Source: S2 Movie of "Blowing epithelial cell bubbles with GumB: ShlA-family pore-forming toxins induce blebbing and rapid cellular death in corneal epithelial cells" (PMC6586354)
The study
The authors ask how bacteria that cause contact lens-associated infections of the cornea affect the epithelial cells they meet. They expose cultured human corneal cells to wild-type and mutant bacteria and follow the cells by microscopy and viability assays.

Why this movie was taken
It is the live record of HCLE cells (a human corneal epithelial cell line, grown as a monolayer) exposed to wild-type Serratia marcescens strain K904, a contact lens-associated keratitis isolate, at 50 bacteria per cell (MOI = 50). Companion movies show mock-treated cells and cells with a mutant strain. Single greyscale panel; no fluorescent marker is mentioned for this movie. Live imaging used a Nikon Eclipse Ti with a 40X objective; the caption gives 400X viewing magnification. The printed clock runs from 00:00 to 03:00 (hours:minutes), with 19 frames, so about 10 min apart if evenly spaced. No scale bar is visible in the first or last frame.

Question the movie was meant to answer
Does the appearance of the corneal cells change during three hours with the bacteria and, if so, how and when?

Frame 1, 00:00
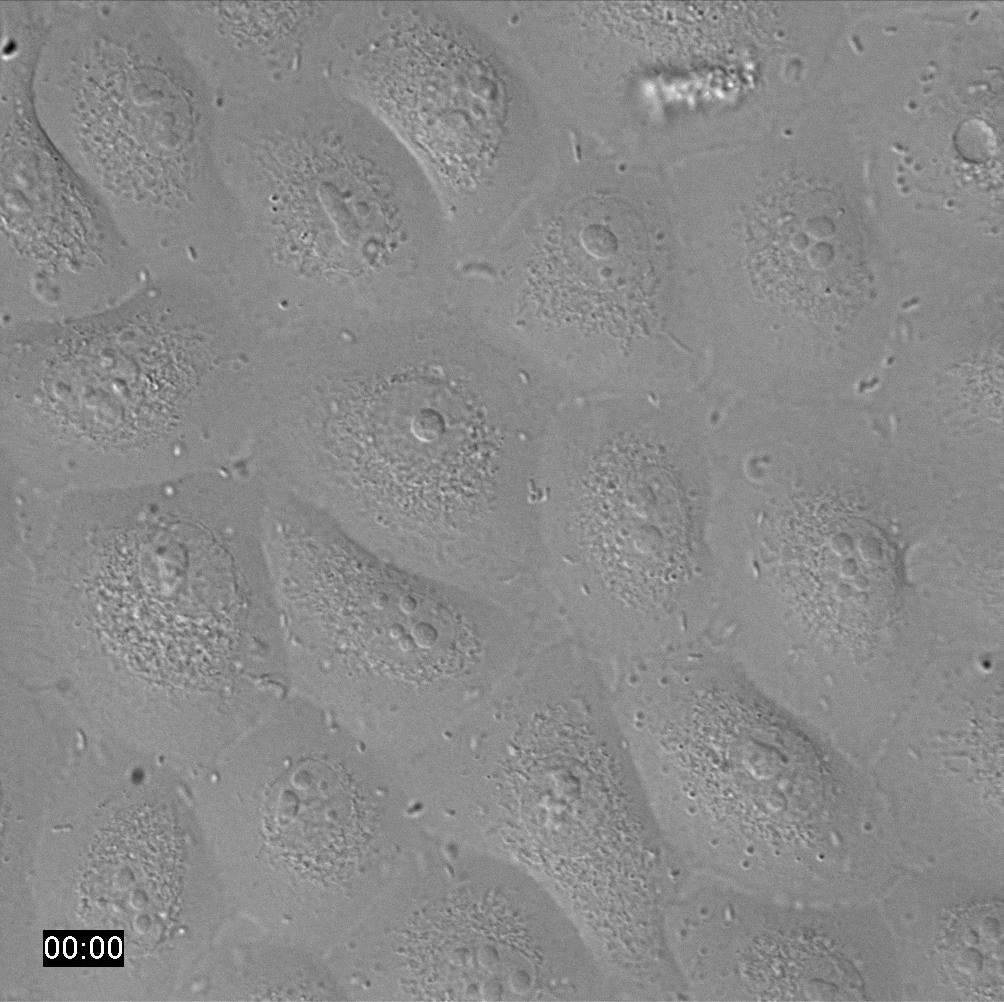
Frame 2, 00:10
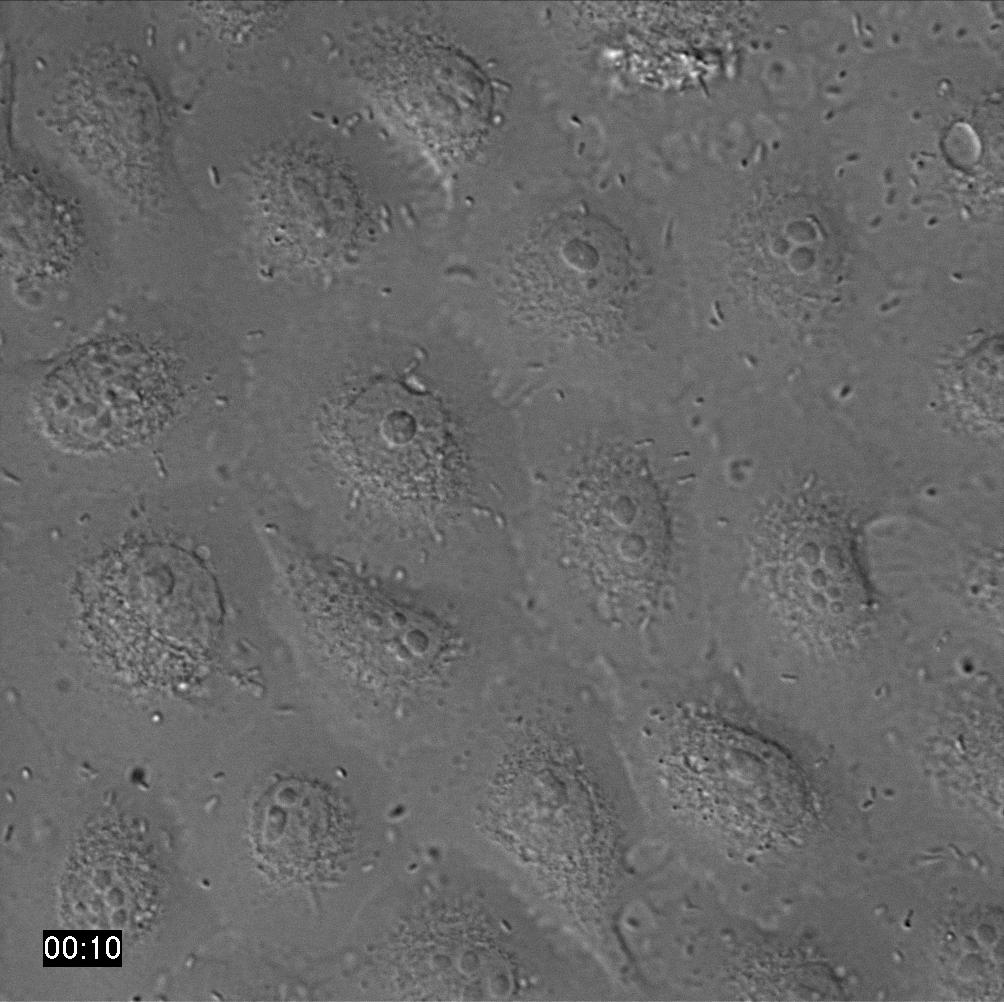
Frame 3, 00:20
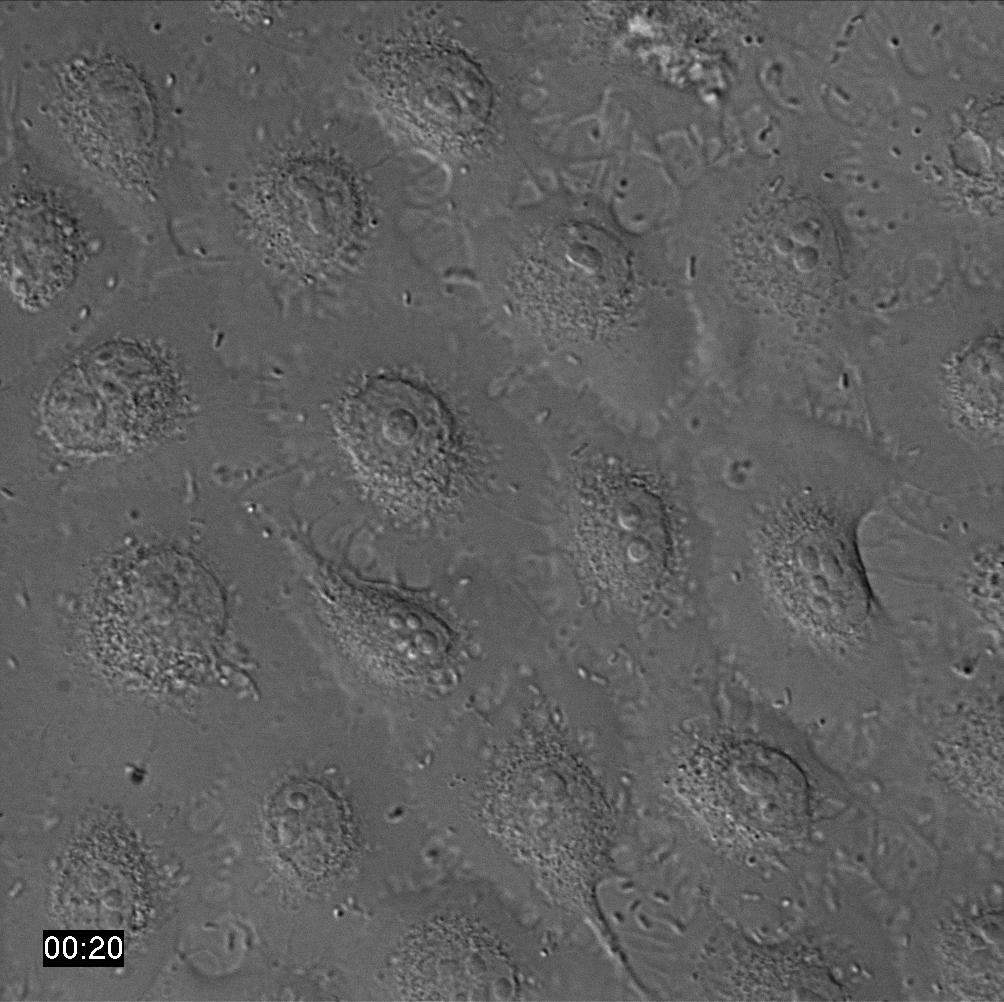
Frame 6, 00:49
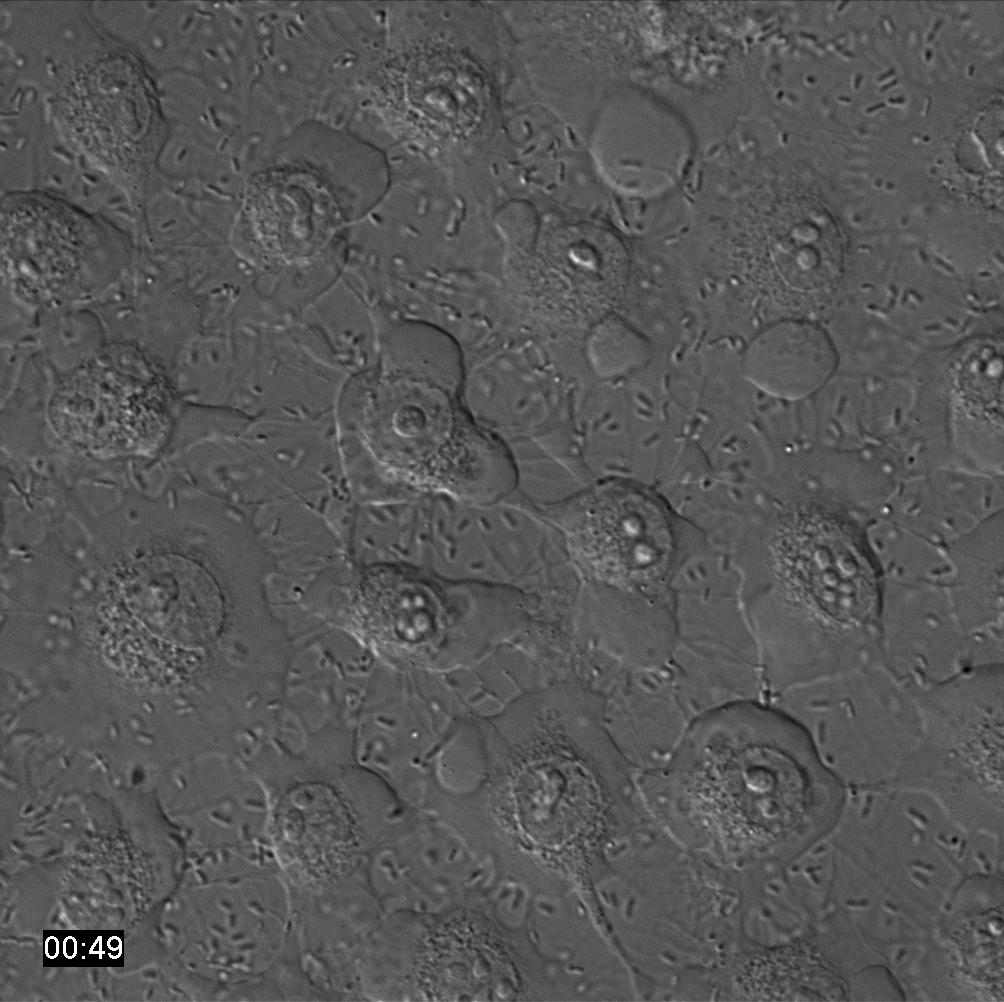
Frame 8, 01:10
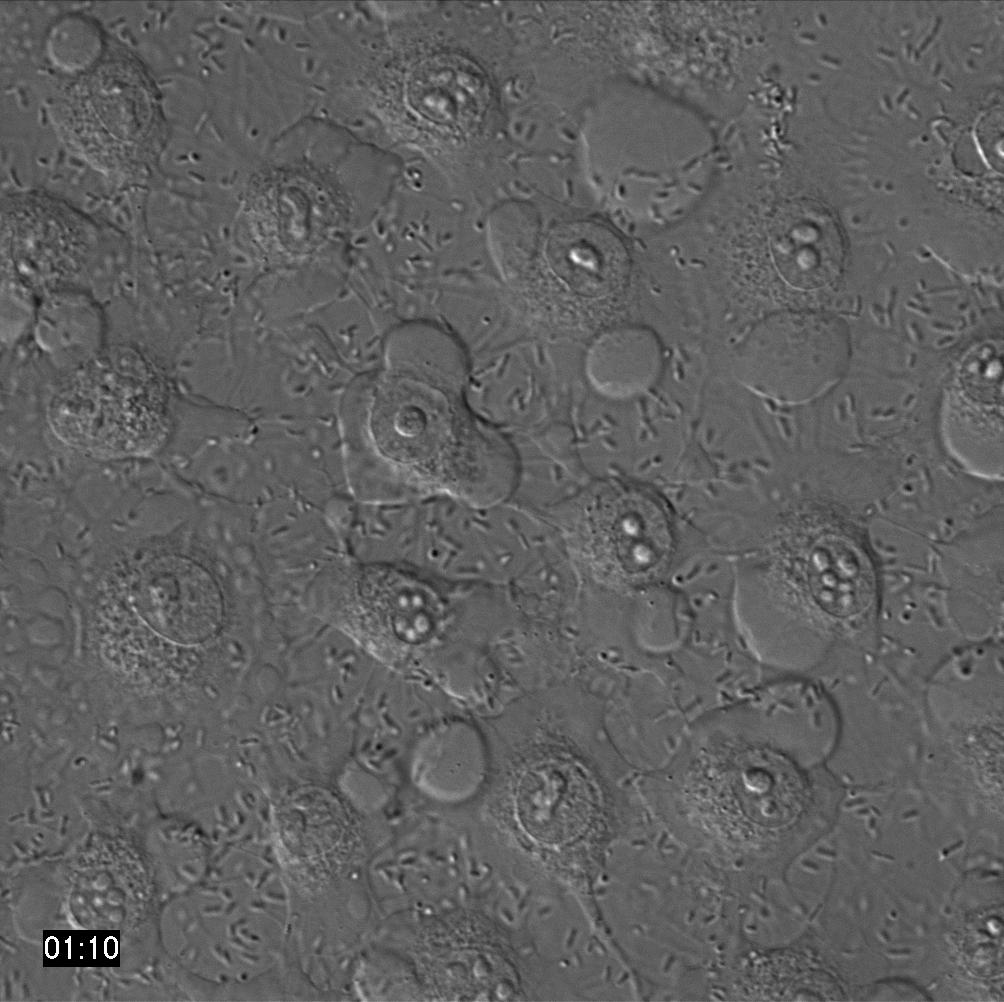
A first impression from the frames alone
The sheet opens through many rounded, rimmed holes, which may be dewetting apertures through cells rather than only failed junctions. At 00:30 the thin margins carry many round or scalloped loops of roughly similar size, each with a fine refractile edge. By 00:40 to 00:49 they have given way to broad spaces crossed by strands. Simple junction cleavage would be expected to open slits along borders, whereas round rimmed openings resemble a thin film dewetting under line tension. Some bacterial toxins are known to open transcellular holes in endothelial cells by weakening actomyosin. Some loops may lie within a single lamella, and a few enclose or adjoin rods, but the faint borders at 00:20 to 00:30 do not settle this. The notes call them gaps without asking whether they pass through cells or between them.

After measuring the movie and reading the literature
Infected corneal sheet opens through round, rimmed holes
In one movie, about 30 minutes after Serratia bacteria were added, a sheet of corneal cells showed at least 36 rounded, rimmed openings that gave way to wide gaps, but whether they open between cells or through them cannot be told from this recording.

The question is whether holes that open in a corneal cell sheet pass through cells or between them. This movie cannot answer it: there is no junction or membrane label, frames are 10 min apart, and my one test of position against cell borders was null.

What is seen is solid for one movie. At 00:20 the margins show faint scallops and a few openings; at 00:30 rimmed, rounded loops cover most of the field; by 00:40-00:49 broad spaces crossed by strands have replaced them. I outlined 36 loops, mean radius 37.6 px, range 17.5-82.5, so sizes vary widely. Stage shift is about 1 px or less. Rods were denser inside loops than in the uncovered thin area (14 v 13 detections, about three-fold by area; 7 v 5 at a stricter threshold), but the strictest gave 0 v 1 and 18 of 36 loops held none. Merging into bare spaces is the better evidence that they are openings. Neither control shows rimmed loops in the 12 of 19 frames viewed, though the mock field is sparser and the mutant has fewer bacteria in focus at that time.

On position, 28 of 36 loops touch a border traced in frame 1; random placement gives 24.5, range 19-30, and centre distances match chance. Four loops lie more than 10 px away, three where tracing is incomplete, and traces are uncertain by about 20 px. Two rows, 6 of 36 loops, could be followed, and both became gaps between neighbouring cells. One pair instead flanks a border. I therefore prefer piecemeal contact failure with margins drawn into arcs, at about 55%, as inference from few cases. Roundness does not decide, since tension rounds both kinds of opening.

The cause is also untested here. A 2017 study reports that ShlA, a Serratia pore-forming toxin, leads to cadherin cleavage, junction rupture and retraction, and delta-gumB bacteria have much less shlA transcript. That fits, but no shlBA-mutant movie exists. Endothelial tunnels of similar size follow actomyosin relaxation and reseal; no loop was seen to close.

The source text describes later blebs and rounding, and the figures I opened (1, 3, 5, 7, S1, S2) show endpoints; the others remain unopened. What is left as new is an undescribed early rimmed-opening stage, in one movie, of a largely expected breakdown. Holes through cells remain possible, about 22-25%.

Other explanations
1. Transcellular apertures as the main or a substantial part: 0.25. For: circular closed rims, ridges between neighbours, 4 of 36 loops over 10 px from any traced border, null border test. Against: tracing is uncertain by about 20 px (the same edge differs by about that much between frames 1 and 5) and incomplete near 3 of the 4; the 2 rows followed ended as gaps between cells; no closure was seen. Endothelial tunnels follow actomyosin relaxation and reseal. Test needed: membrane and junction labels; not available.
2. Mechanical tearing of dying thin margins: 0.10. For: calcein is lost by 2 h in the paper. No viability signal at 30 min, so untested.
3. A mixture or another retraction mode, such as loss of substrate adhesion: 0.08. Untested.
4. Raised blebs or ruffles: under 0.02. Loops merge into bare spaces, and the paper's blebs are smooth discs that become prominent from frames 5-6 on. No z-stack exists for this movie.
5. Focus or display artefact: under 0.01.
Line tension rounds gaps between cells as well as holes through them, so roundness does not separate 1 from the preferred reading. Opening speed, needed to test dewetting, cannot be measured at 10 min per frame.

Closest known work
Nearest opened: PMC5584975. ExlA and S. marcescens ShlA lead to calcium entry, ADAM10 activation, E-/VE-cadherin cleavage, junction rupture, cell retraction and rounding. Same toxin family and outcome; other cells, and the passages read do not describe rounded rimmed openings. Left as new: only the rimmed-opening stage at about 30 min, in one HCLE movie.
PMC5490010 (opened): toxin-induced transendothelial tunnels as cellular dewetting, to about 10 um radius, with actomyosin cable and resealing. Similar size and shape; differs in endothelium, relaxed actomyosin and reclosure.
PMC5263249 (opened): ExlA on A549 cells, rounding then loss of cytoplasmic label; no holes in the passages read.
Abstracts only: PMC10959525 (tunnels from RhoA-inhibiting toxins); PMC10165398 (rounding and retraction fibres on adhesion loss). Searches for transcellular holes in epithelium with pore-forming toxins gave no match by title or abstract; that is a narrow search.

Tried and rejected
Automated ring detector: hundreds of peaks in every movie including mock, did not isolate frame 4; not used, so absence in controls rests on viewing. Tile-wise registration of frame 1 to 2 gave inconsistent shifts because cells move; the global shift was used and checked by eye on static debris. Border-distance test: null and low-powered, since thin area is by nature near borders. Rod density: favourable at two thresholds, uninformative at the third (0 v 1). Bacteria nucleating holes: 18 of 36 loops had no detected rod, and rods may settle afterwards; not supported.

